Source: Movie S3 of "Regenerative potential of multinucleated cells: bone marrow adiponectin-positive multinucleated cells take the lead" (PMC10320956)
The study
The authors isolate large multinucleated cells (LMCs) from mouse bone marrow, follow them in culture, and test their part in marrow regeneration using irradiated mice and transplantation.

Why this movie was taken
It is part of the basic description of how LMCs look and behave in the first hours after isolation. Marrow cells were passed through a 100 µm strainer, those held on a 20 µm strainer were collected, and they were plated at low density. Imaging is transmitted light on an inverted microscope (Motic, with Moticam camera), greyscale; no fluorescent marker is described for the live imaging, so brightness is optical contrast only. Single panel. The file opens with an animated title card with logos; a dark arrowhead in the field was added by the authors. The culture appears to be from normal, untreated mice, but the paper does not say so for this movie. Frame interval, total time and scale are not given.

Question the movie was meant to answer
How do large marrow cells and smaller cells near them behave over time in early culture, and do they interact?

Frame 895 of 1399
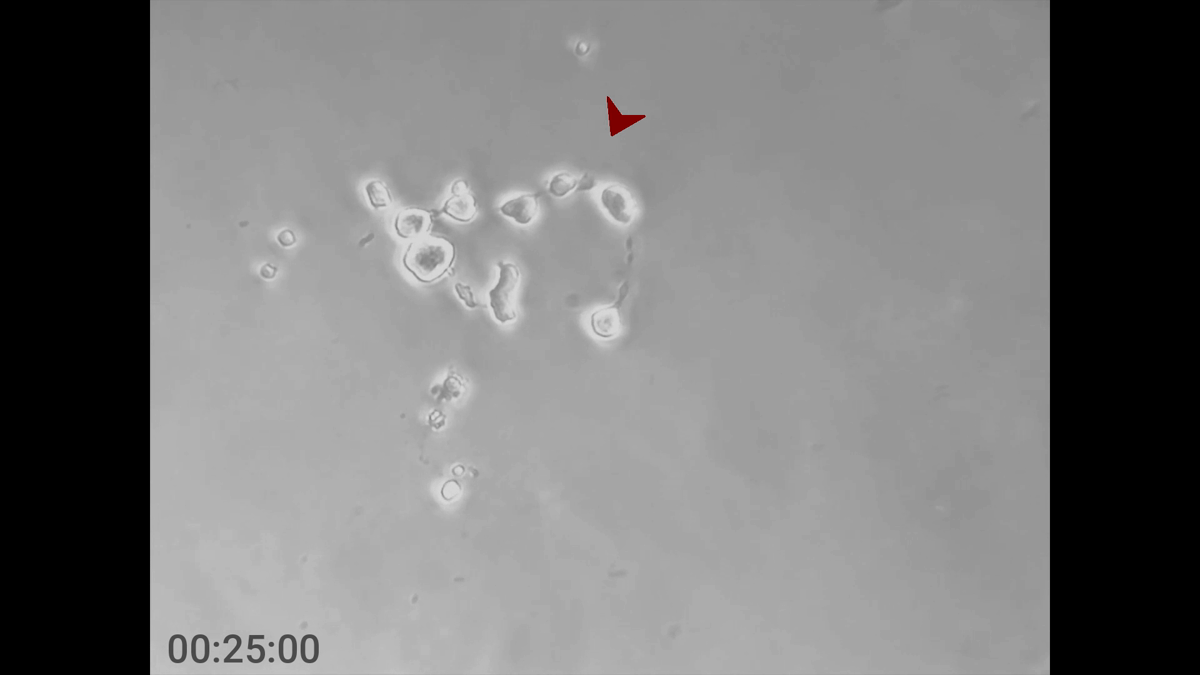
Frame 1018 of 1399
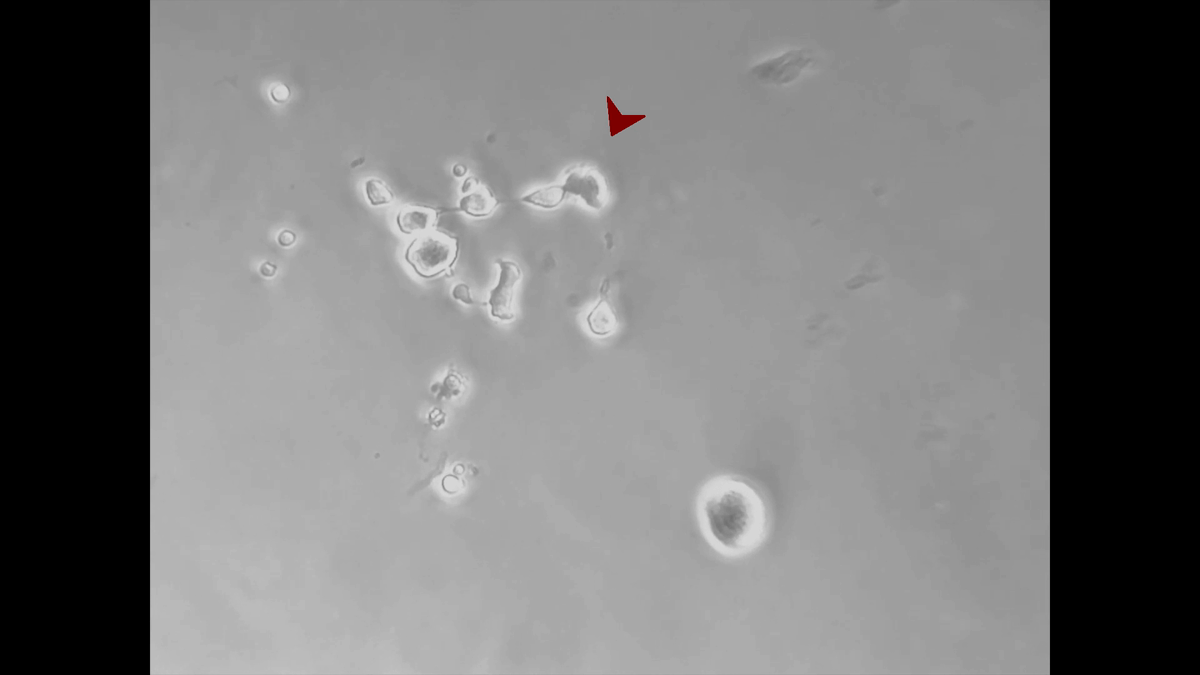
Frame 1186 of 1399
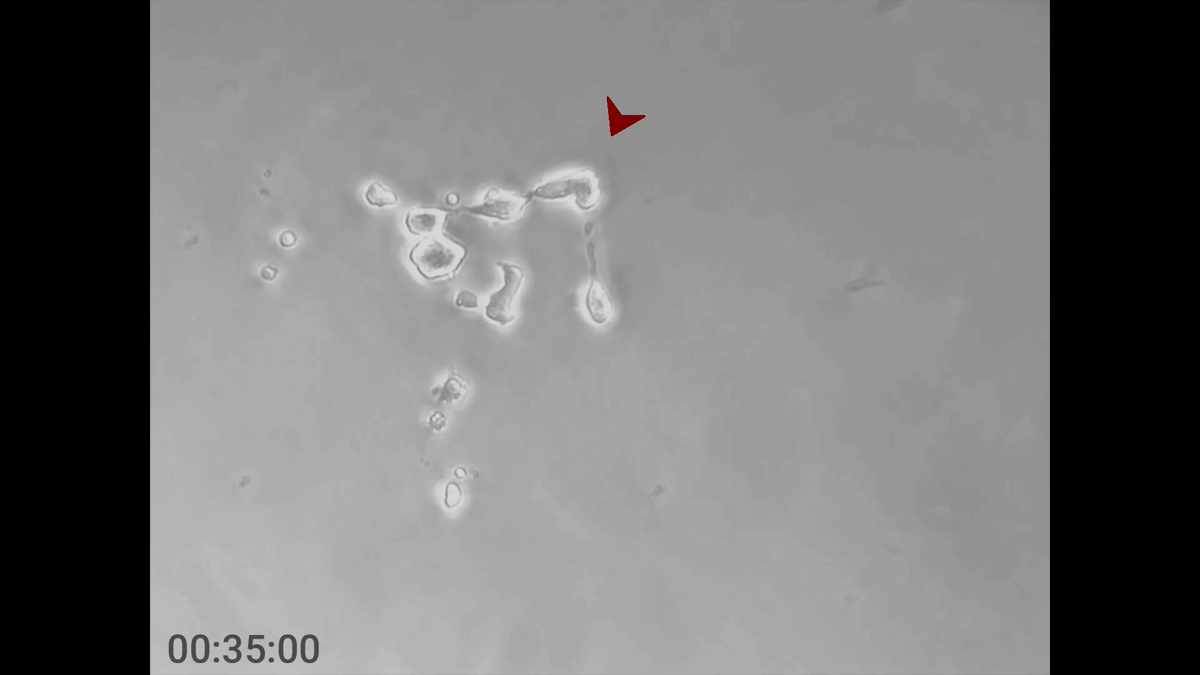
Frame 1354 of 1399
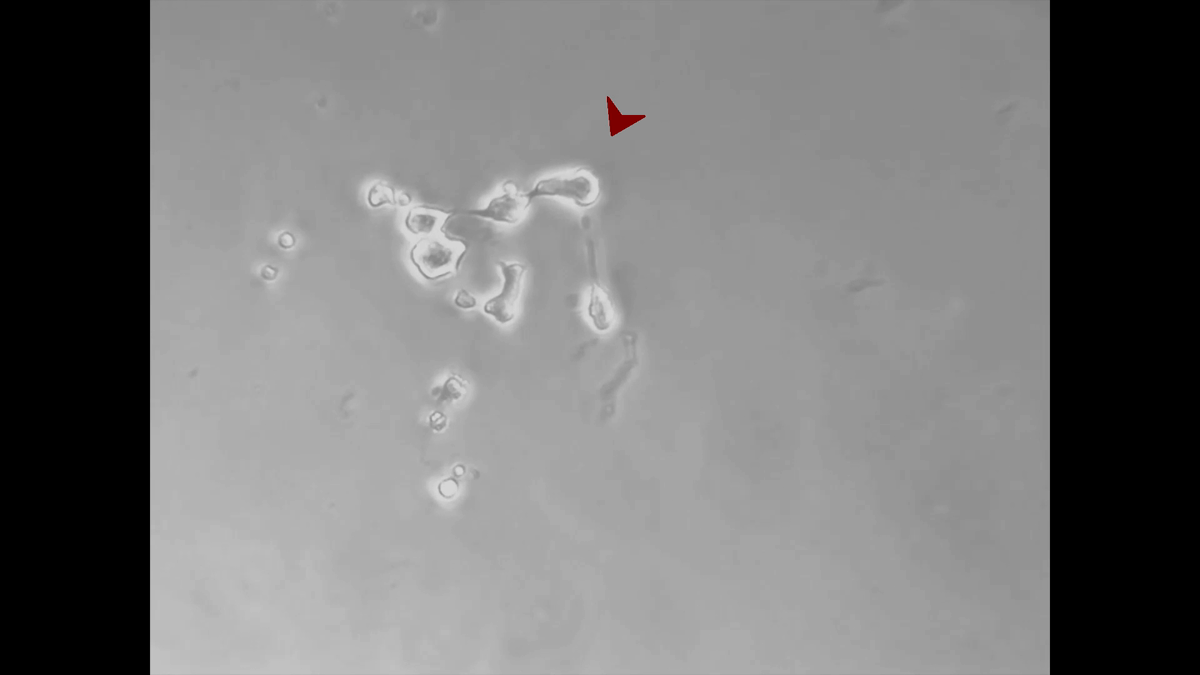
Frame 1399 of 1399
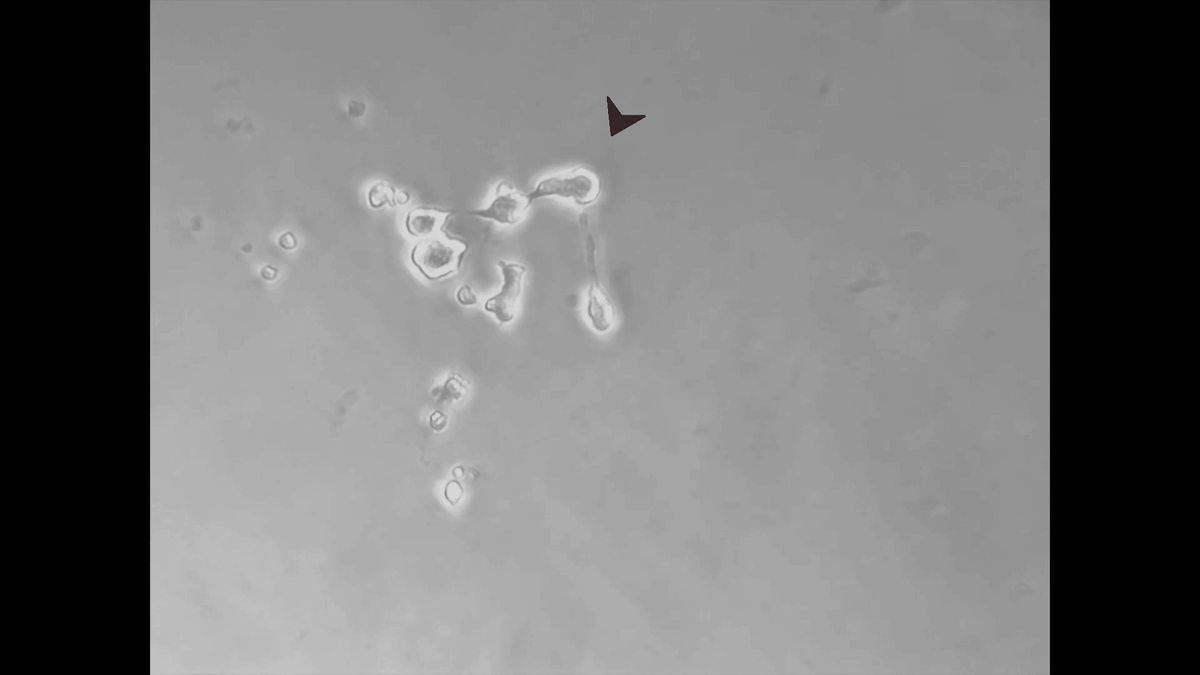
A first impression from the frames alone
The joined cells lose their visible border, reopen a cleft, then close again. Seen: the cells share one lobed outline at 1015-1018. Near 1091 a bright notch separates the dark rounded end from the pale spindle, and by 1168-1186 the outline is again nearly continuous. Inference: the first loss of border was probably adhesion or overlap, or a narrow cytoplasmic bridge that stayed open while the rest of the contact peeled apart. A join, partial release and rejoin sequence is more informative than a single merge and warns against scoring fusion from outlines alone.

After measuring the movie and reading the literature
Merging marrow cells briefly show a gap again
In one event of a movie labelled cell fusion, the border between touching mouse marrow cells fades, a partial gap shows again for just under two minutes and then fades once more, so the first loss of border does not by itself show that the cells had fused.

No label in this movie shows membranes, nuclei or mixing of contents, so fusion itself cannot be tested. What can be tested is whether a border goes, returns and goes again. It does, once: in 1 of 4 touching contacts looked at across three movies.

Three bodies take part: a pale pear-shaped cell (A), a small lobe or cell on its neck (B), and the dark rounded cell under the arrowhead (C). By frame 1015 B and C share one dark outline, while A is still outlined. The bright barrier between B and C falls from 66 grey levels to 4-8, rises to 13-26 at 1081-1126, and falls to 6 by 1162. It reaches 10 in 18 of 18 decoded cleft frames and 0 of 19 joined frames; the same measure inside C does so in 1 of 18 and 2 of 19. At about 2 s per frame the cleft lasts just under two minutes. A 4-px stage jump at 1092 does not make it, since it is there before and unchanged after.

The cleft is incomplete. Its weakest offset stays at 3-8, and dark strands cross or overlie it. C's dark patch gains on joining (544-594 px) and loses most of that at 1087-1111 (388-419 px), but not yet at 1075-1081, and by 1117 it has rejoined in this measure. The dark line between A and B nearly vanishes before the cleft (1-2 grey levels at 1051-1075), which fits B joining A, but returns to 7-16 during it, which does not fit cleanly.

I favour adhesion or overlap, then partial peeling of B toward A, then renewed contact. That is inference: touching thick cells can lose their halos without membranes merging (established knowledge). A narrow open bridge, as the first reader also allowed, and true fusion with an internal fold remain possible. The final join could be fusion or tight contact.

Three other touching pairs, one in this movie and two in Movie S1, kept a border in sampled frames. So contact does not always erase a border here, and no repeat was found.

The source paper says a mononucleated cell fused with a large multinucleated cell, citing this movie and Fig. 1F. Fig. 1F shows visibly different cells, and the passages read do not mention the cleft. The nearest paper opened, a review of osteoclast and macrophage multinucleation, already describes cells that collide and detach and partners that cancel their pairing, and argues that steps before pore expansion are reversible. What is left is one unlabelled instance in fresh marrow, useful as a caution: at the first loss of border it could be scored as fusion, and within about two minutes a partial border was back.

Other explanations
1. A narrow cytoplasmic bridge B-C persists while the rest peels, about 18%. For: the weakest offset never gives a clear barrier (3-8) and strands cross the cleft. Against: strands may lie above or below; no label.
2. True fusion at about 1015, the bright line being a fold, vacuole row or internal halo, about 14%. For: bright beads and mottled contents at 1111-1141, A-B depth returning to 7-16. Against: C's dark patch shrinks back to 388-419 px, and the line divides two smooth outlines at 1081-1093.
3. Focus change, stage bump or overlying body, about 5%. Against: the cleft precedes the 1092 jump and nothing overlies it.
4. Lobes of one cell or linked sisters, about 3%. For: tethers from the start. Against: B-C barrier of 66 at 937.

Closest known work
Nearest: PMC7554939 (opened, passages), a review of osteoclast and macrophage multinucleation. Mononuclear cells collide and detach; tube-linked partners often break the connection and cancel their pairing; large multinucleated cells can separate into two; steps before pore expansion are argued to be reversible. Same: reversible joining. Differs: osteoclast and macrophage cultures, and no outline-loss, cleft, rejoin sequence in the passages read. Left as new: only this one unlabelled instance in freshly isolated marrow, with its timing.
PMC5550915 (opened, passages): an Arp2/3 inhibitor separates connected osteoclasts. Same: a contact zone that can come apart. Differs: drug-induced, labelled actin.
PMC6221100 (opened, passages): modes of osteoclast fusion in time-lapse. Same: contact geometries. Differs: it scores fusion events.
PMC3970140 (not opened; abstract): HIV-1 contacts may separate or fuse; virus-driven.

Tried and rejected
Lowest-barrier path between snapped seeds: weak rise, up to 12, because seeds snapped to edges and dark detours were allowed; replaced by parallel line profiles. Automatic neck width between A and B: failed, zero where the neck is plainly visible. Replaced by the A-B line depth, whose result is mixed. Null line inside A: unusable. Areas leaking into background were discarded.

